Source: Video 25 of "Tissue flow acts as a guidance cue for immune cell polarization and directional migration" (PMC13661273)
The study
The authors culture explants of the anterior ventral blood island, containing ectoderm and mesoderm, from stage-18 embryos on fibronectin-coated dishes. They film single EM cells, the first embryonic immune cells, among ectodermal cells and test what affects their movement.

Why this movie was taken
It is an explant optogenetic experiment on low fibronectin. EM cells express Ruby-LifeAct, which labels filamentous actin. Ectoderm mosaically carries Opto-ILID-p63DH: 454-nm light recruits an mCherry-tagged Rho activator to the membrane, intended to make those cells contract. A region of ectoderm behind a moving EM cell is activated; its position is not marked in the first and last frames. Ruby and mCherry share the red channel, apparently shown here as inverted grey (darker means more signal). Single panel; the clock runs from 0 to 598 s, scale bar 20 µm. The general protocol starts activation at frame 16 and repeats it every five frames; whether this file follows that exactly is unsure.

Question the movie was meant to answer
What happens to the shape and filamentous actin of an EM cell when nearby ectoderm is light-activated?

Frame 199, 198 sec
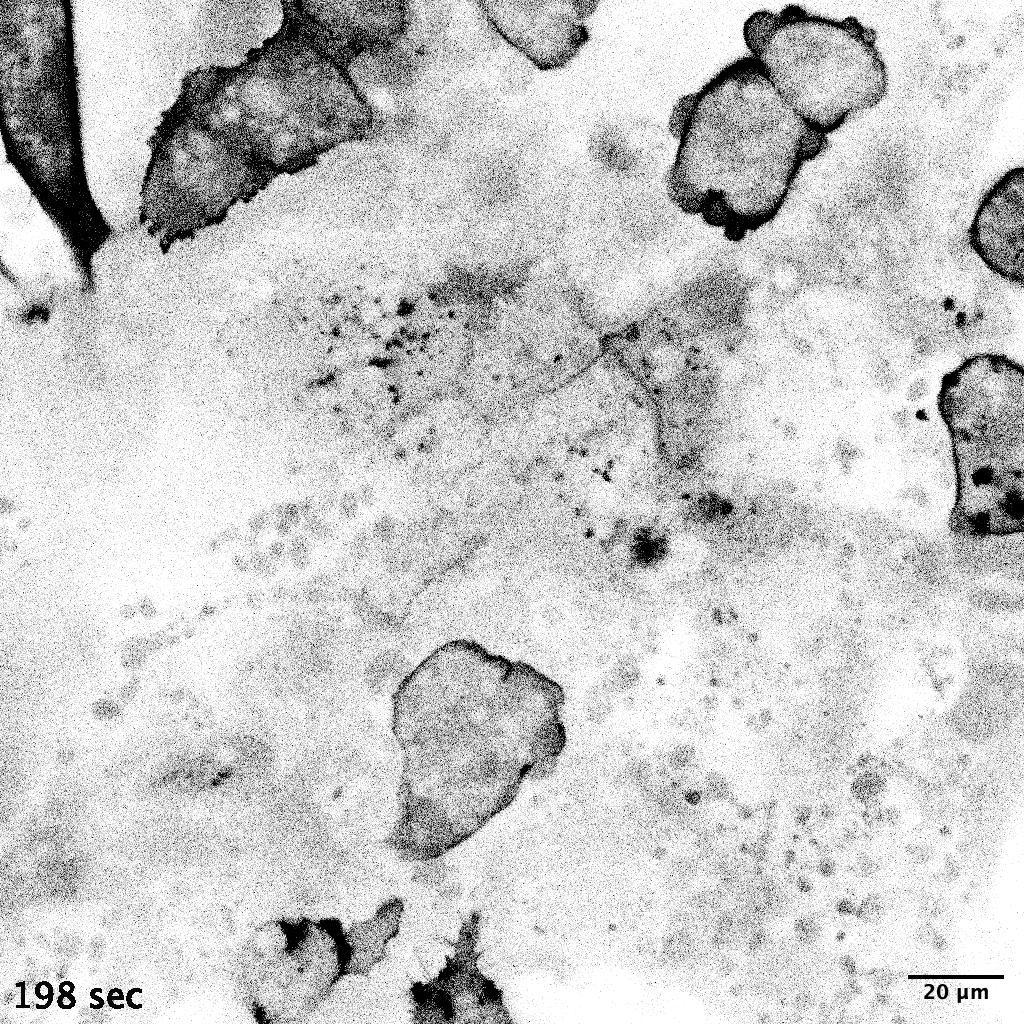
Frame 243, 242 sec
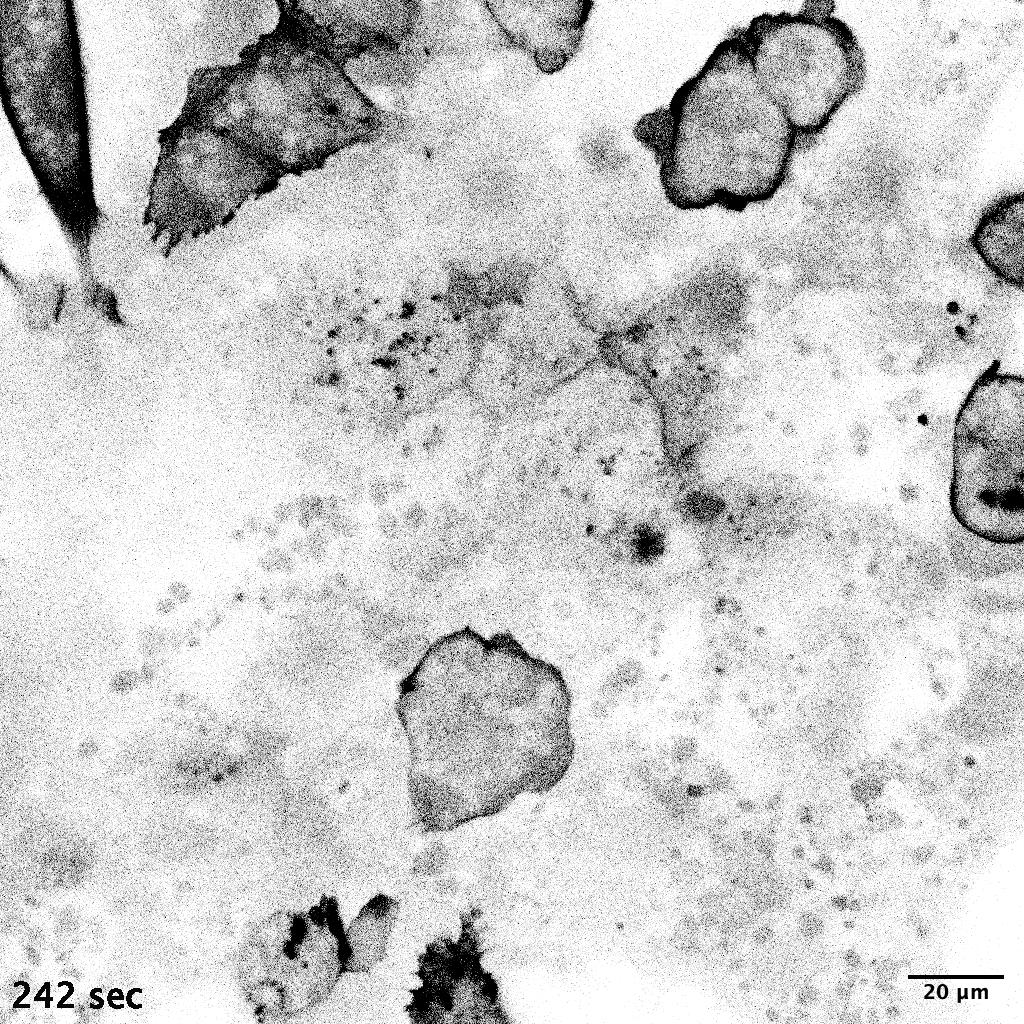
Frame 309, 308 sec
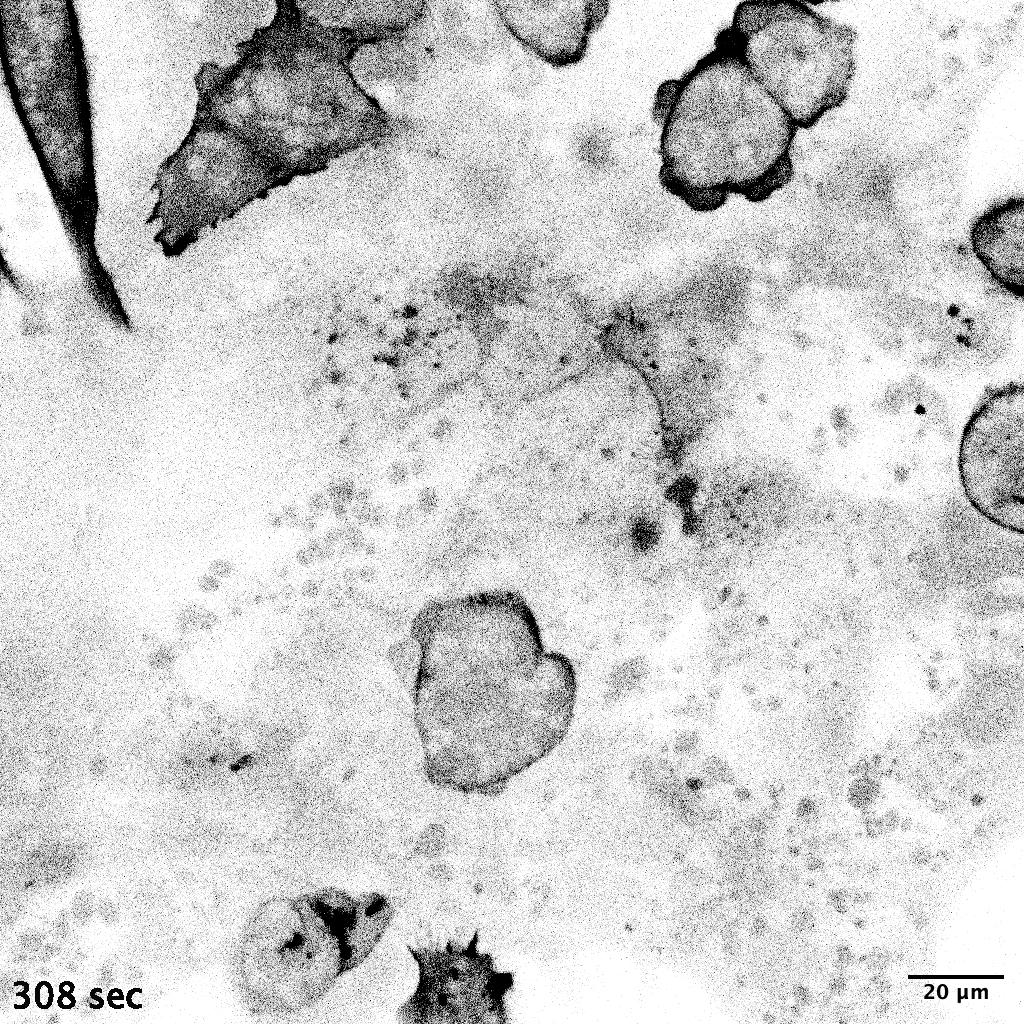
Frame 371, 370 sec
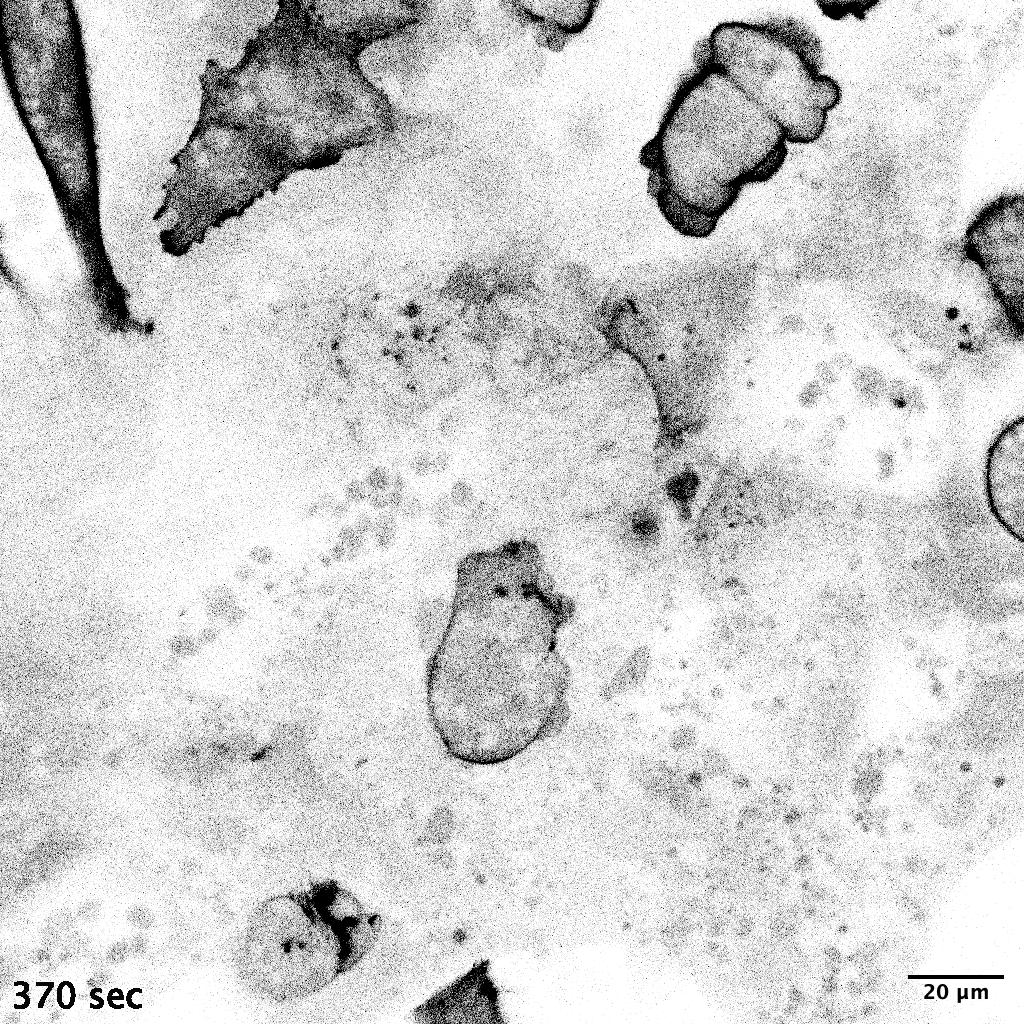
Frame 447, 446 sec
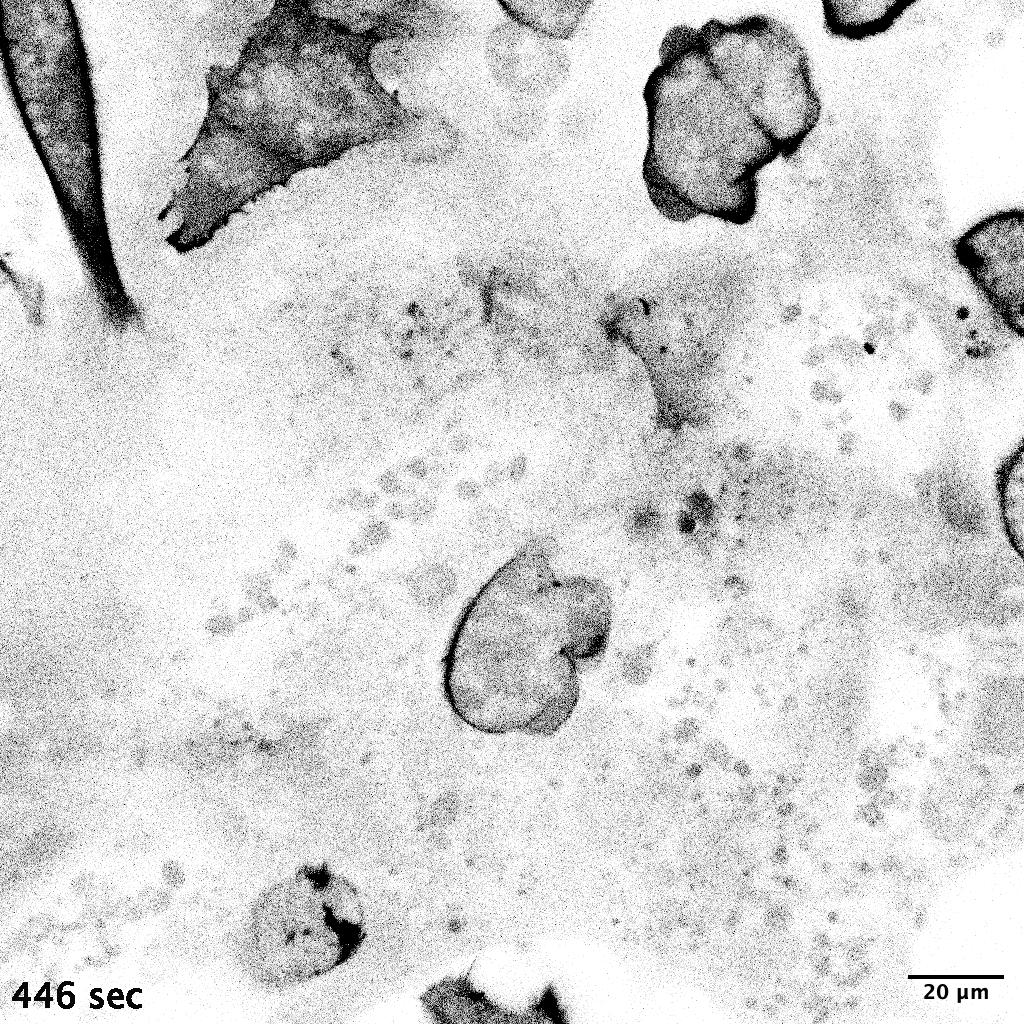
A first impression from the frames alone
EM cell reverses toward the formerly contracting ectoderm by blebs, after the marked light has ended. Seen: after losing its front, the cell advances toward the target from about 275 s. A weakly labelled cap outruns an old F-actin line at about 339-360 s, while the surrounding tissue moves much less. Inference: contraction behind the cell may not simply push it forward. Relaxing tissue could open space, or softened or stretched neighbours could attract it. It could also be random bleb-driven repolarisation.

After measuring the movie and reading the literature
Immune cell turns back toward contracting skin cells
In one filmed frog embryonic immune cell, the front was given up after skin cells behind it were lit to contract, and the cell crept back toward them, partly by pale bulges that then filled with actin; the turn is already the source paper's result, and its cause is untested in this single cell.

What cannot be tested comes first. Whether light-induced contraction caused this turn needs lit explants without the construct, a longer baseline and more actin-labelled cells. This file offers one such cell and 15 frames before light.

An embryonic myeloid cell moves away from a patch of ectoderm; the patch is lit in pulses, and the cell turns back. That is real in this 1 cell. Its mean distance from the patch grows from 57.9 to 65.1 µm by frame 101, then shrinks to 37.1 µm by frame 410, at 5-7 µm/min for most of the return. The first reader placed the start near 275 s. It is earlier: distance peaks at frame 90, and the kymograph climbs steadily from about frame 100. The last marked pulse is frame 101. So the turn begins at the end of the light block, and most of the return follows it, while the mCherry pattern in the target fades.

The cap detail is also real. Between frames 328 and 366 pale caps appear beyond a dotted F-actin line. The one cap measured brightens from 32 to 89 within about 8 s. Membrane first, actin later is what a bleb does; without membrane and myosin markers this stays an inference. Bulges occur on other sides and before light.

The tissue moves more slowly than the cell, as stated, but in the same direction, about 1-2.5 µm/min during the return. This argues against relaxing tissue opening a gap. It fits the cell following inward flow, but three measurements weaken that. Near-side flow was equally strong while the cell still moved away. Far-side flow continued after the cell stalled. The target side was LifeAct-rich before light. A new actin foot also forms on the opposite side at the end. Spontaneous repolarisation is therefore not excluded.

The paper already reports the turn. It states that contraction from behind often reverses EM cells, and that in this movie new actin protrusions formed from the former rear. It gives statistics from 18 cells and an in vivo control. Approach occurs in 2 of 2 further explant movies, but clearly after light in only 1, Video 23; in Video 24 it had begun before. Reviewers discussed this movie, including cells that did not follow. Figure images were not available. Neighbour tension is known to affect blebbing in zebrafish germ cells.

Verdict: a correct observation with a late onset, mostly the source paper's own result. The bleb order and after-light persistence are small single-cell leads.

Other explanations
1. Spontaneous repolarisation of a bleb-prone cell, about 28%. For: blebs at frames 0-15 and on many sides throughout; a new actin foot on the opposite side at 580-599 s; same near-side flow during movement away and movement back; the top-left EM cell goes only 90.7 to 88.7 µm (rough tracking). Against: the paper's 18 explant cells and in vivo control. Not excluded for this cell. 
2. Relaxing tissue opens space, about 5%. For: target mCherry contrast fades over frames 140-260 as the cell advances. Against: the turn begins before fading, and near-side tissue still moves inward until about frame 400. 
3. Softened or stretched neighbours, or a contact/bound ligand, about 5%. Not measured here; the authors leave bound ligands open in the review file. 
4. Passive dragging as the whole explanation, about 2%: the cell moves several times faster than its neighbours, though dragging may add roughly 20-40% of the displacement (inference from the two speeds). 
5. Stage drift or focus change as the whole effect: rejected; patches and cell move at different speeds.

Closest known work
PMC13661273 (source, opened in part): same cell, same reversal, same active-repolarisation conclusion; differs in calling the new front actin protrusions, with no bleb order or after-light timing in the passages read. 
PMC10110502 (zebrafish germ cells; passages opened), nearest other paper: neighbour cortical tension affects blebbing frequency and protrusion type changes with tissue; differs in cell type, and no light-driven contraction in the passages read. 
Left as new after these two: only the order membrane cap then F-actin, and persistence after the marked light, in 1 cell. 
Search openings only, not opened: PMC4328143 (contractility fluctuations trigger stable-bleb motility), PMC7588466 (E-cadherin focuses germ-cell blebs at the front), PMC9337749 (bleb review); PMC5477492 (flow reverses after local RhoA stops, inside the activated cell).

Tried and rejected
First segmentations lost the cell early or were cut off at the top; replaced by a check. First flow script failed on a library argument. A first other-cell tracking run returned nothing; the repeat is rough, with a likely merge for the doublet and losses for bottom-left and right cells, so only the top-left track is used. First circle search in Videos 23/24 was contaminated by the coloured outline panel; redone on the left panel. Ruled out: onset at 275 s; tissue springing away while the cell advances; near-duplicate frames. Dropped on re-check: Video 24 as a clean repeat (approach already under way before light), the LifeAct ratio as evidence of a new front, and the cell's stall as proof of flow-following (far-side flow continued). Angular edge map used only qualitatively because cell concavity distorts it. Video 22 shows ectoderm retraction with protrusion loss, not a directional test.

